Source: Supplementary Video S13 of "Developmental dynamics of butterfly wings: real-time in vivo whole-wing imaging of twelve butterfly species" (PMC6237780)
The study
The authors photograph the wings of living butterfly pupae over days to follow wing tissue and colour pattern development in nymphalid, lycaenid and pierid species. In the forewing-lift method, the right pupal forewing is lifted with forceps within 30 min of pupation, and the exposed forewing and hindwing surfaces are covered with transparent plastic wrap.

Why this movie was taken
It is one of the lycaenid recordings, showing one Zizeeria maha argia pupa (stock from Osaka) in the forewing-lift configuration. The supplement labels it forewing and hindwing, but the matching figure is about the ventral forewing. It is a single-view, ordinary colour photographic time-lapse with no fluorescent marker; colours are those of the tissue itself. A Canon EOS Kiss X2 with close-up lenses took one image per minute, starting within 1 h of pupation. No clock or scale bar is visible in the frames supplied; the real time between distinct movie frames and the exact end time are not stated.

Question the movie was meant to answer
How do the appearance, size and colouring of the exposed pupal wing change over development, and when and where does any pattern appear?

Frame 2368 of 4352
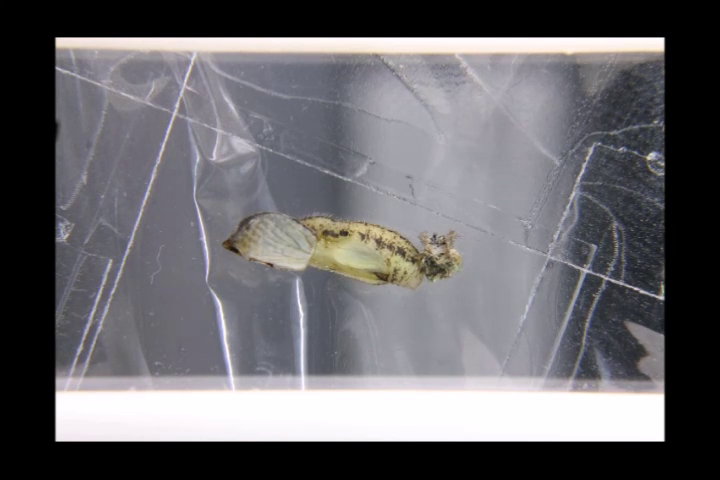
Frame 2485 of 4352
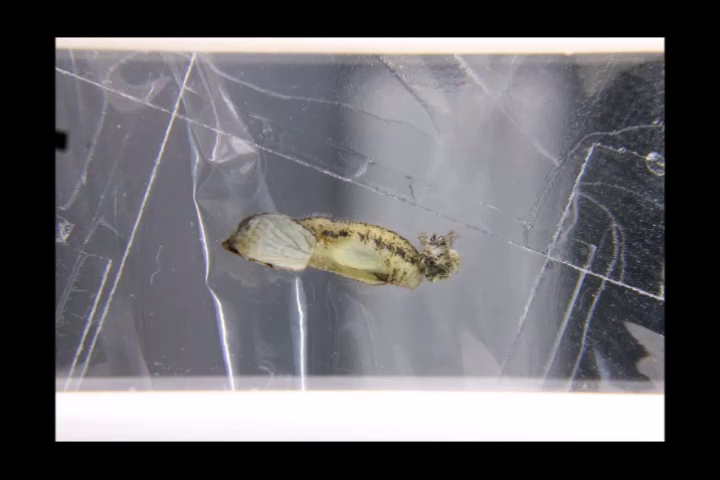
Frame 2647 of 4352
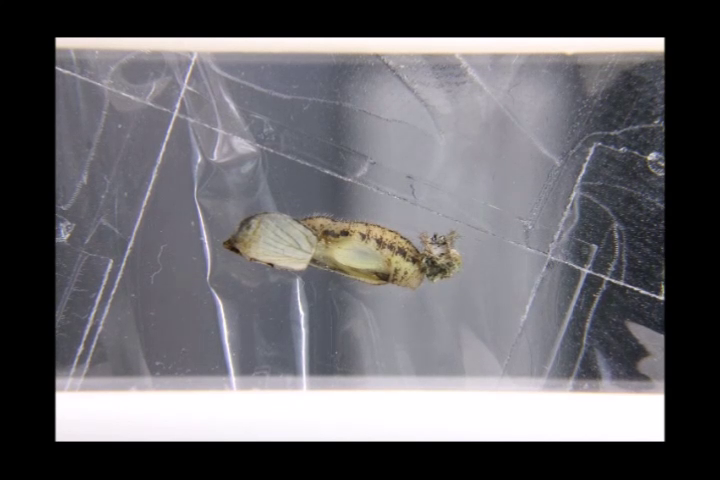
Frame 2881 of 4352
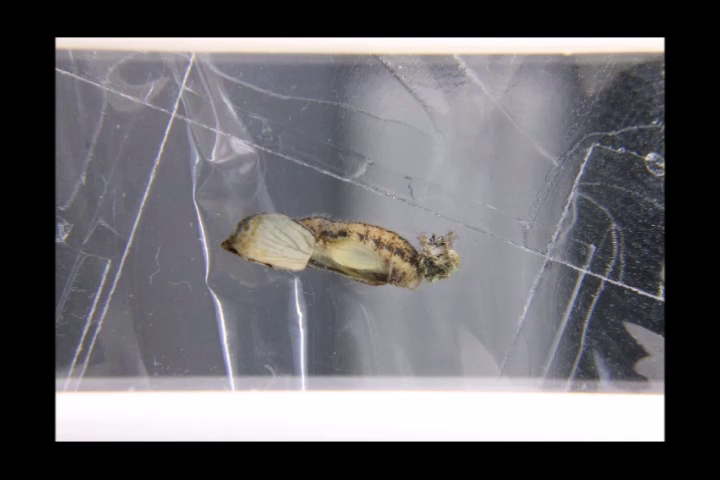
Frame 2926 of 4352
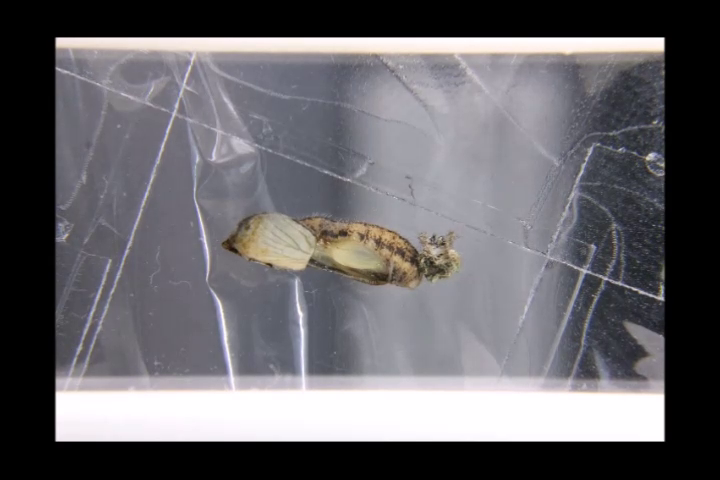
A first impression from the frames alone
Patches that resist whitening may prefigure the outer adult spots well before pigment. Seen: when the forewing turns milky (2346-2485), several grey-brown patches in the outer region stay unwhitened. They keep their contrast through 2839-2963 while the ground around them yellows. At 3086-3210 brownish outer spots appear in about the same places. Known from other butterflies: scales of different future colours mature at different rates, and melanic scales tend to mature late. Inference: scale cells of the future outer spots may stay translucent longer, so the pattern would show as a maturation delay hundreds of frames before melanin. The notes treated these patches as residual pupal mottling or delayed distal tissue. Leftover mottling that happens to lie near the spots is the main rival.

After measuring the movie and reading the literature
Unwhitened wing patches mostly follow early dark streaks
In one living blue butterfly pupa, the dark patches left when the wing turns white lie mainly on dark streaks already present days earlier, and not on most of the later adult spots; the streaks are probably in the pupal shell behind the wing.

What could not be tested comes first. No viewed frame shows this animal's lifted forewing shell empty, and the other Z. maha forewing movie (S12) is too wrinkled to serve as a replicate. The result is therefore one animal, with supporting evidence from one Lycaena phlaeas.

A butterfly's wing develops inside the pupal shell. Here the forewing is lifted and seen from beneath, so early on dark streaks show through or on a transparent wing. As scales grow the tissue turns milky. The first reader noticed patches in the outer wing that escape whitening, and proposed that they are slow-maturing scales of the future outer spots.

The patches are real, and the outer wing whitens later and less than the base. Their map, however, is mainly that of the early streaks. At frames 2345 and 2489, 9 of 9 patches lie at least 60% on streaks; at 2841, 3 of 5 do. Overlap is 92% at 2345 and 68% at 2841, where streaks cover 32% of the region, and no displaced streak map did as well. Overlap with the final dark marks is at chance. Over the outer wing, the correlation with the final spots stays at or below 0.11 until 2921, then climbs to 0.48 at 3089 and 0.93 at 3209. Of eight future spots inside the marginal strip, seven were not darker than their surroundings at 2649-2921; the eighth lies on a streak.

In L. phlaeas (S15) the streaks match the empty case after the adult has left (r 0.93), so there they belong to the shell. That this holds in Z. maha is inference, helped by a later study stating that the cuticle coloured while the wing was transparent.

Several measurements limit the claim. Streak correlation is only about 0.4 by 2841, and a third of patch pixels then lie off streaks. In the marginal band, correlation with the finished wing reaches 0.52 before melanin, and overlap with it is borderline. Two marginal marks could be a true early pattern, but both lie on streaks. In S15 and S4 the adult-pattern match also creeps up before spots are clear, with confounds.

The source paper prints the patches in Fig. 8b without comment; Fig. 9a prints fading streaks in L. phlaeas. The link between scale maturation rate and colour is already discussed in print.

Conclusion: persistent patches confirmed; spot correspondence not confirmed, ambiguous at the margin; a maturation prepattern is not supported. Photographing this forewing's empty shell, or dissecting it off at the whitish stage, would settle the rest.

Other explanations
1) Maturation delay at the outer spots generally, about 4%: predicts spots darker than surround at 2345-2921; 7 of 8 were not at 2649-2921 and overlap with 3265 is at chance. A delay too small for compressed 720x480 video remains possible.
2) An early marginal component (late scales or pale pigment), about 10%: marginal-band correlation with 3457 rises to 0.52 before melanin; overlap with 3457 is borderline (null fraction 0.032 at 2841, 0.078 at 2921). Weakened because the two candidate marks, x61,y32 and x58,y49, also lie on streaks (95%, 81%), the rim casts shadow, and the match to 3265 is low.
3) General distal delay without pattern: seen, and part of the best explanation.
4) Olive/yellow fluid or diffuse early pigment in the outer zone: may explain patch pixels off the streaks (18-21% of patch pixels at 2841-2921 match neither template); not tested.
5) Jitter: 0-2 px, corrected; it made a false dip at 2489 in the first registration, not the patches.

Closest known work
Nearest: PMC8320941 (opened, passages): same species and method. Cuticle coloured soon after pupation while the wing stayed transparent; tissue then whitened as scales elongated; the third spot array emerges first, its first spot faintly visible from the first coloration image. Same: coloured cuticle, transparent wing, whitening, spot order. Differs: the passages do not discuss patches that resist whitening. PMC10161628 (opened, passages): discusses the heterochrony hypothesis linking scale maturation rate to colour, citing Koch et al. 2000 (not opened). PMC3931798 (opened, passages): J. orithya organising centres dark in early autofluorescence. PMC4701663 (not opened, abstract opening): pupal cuticle spots mark eyespot foci. PMC6237780 (source, opened in passages). Left as new: nothing biological, only the measured attribution of these patches mainly to early streaks.

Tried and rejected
Rim-based registration: replaced by static scratches. Blue channel and local shifts up to 3 px did not rescue a spot match in the outer zone (old registration). Rotation nulls in the marginal band are biased low by the non-circular rim, so exceedance there is not proof; a shift null was added. S12 unusable. S4: correlation with final spots rises from 0.07 at 1000 to 0.26 at 2557 (0.47 to 0.62 with best shift) before spots are clear, but a wound-like mark and veins confound it. S18: at most 0.25 until 3853, 0.31 at 4384, then 0.77 at 4440. S15, distal box, unshifted: match to the adult pattern rises 0.15 (2801), 0.31 (3851), 0.37 (4131), 0.46 (4251), before the jump to 0.63 at 4351; this goes against a strictly absent prepattern, though broad shading could give it. Searches returned no title or abstract opening reporting spot-shaped late whitening in a lycaenid.

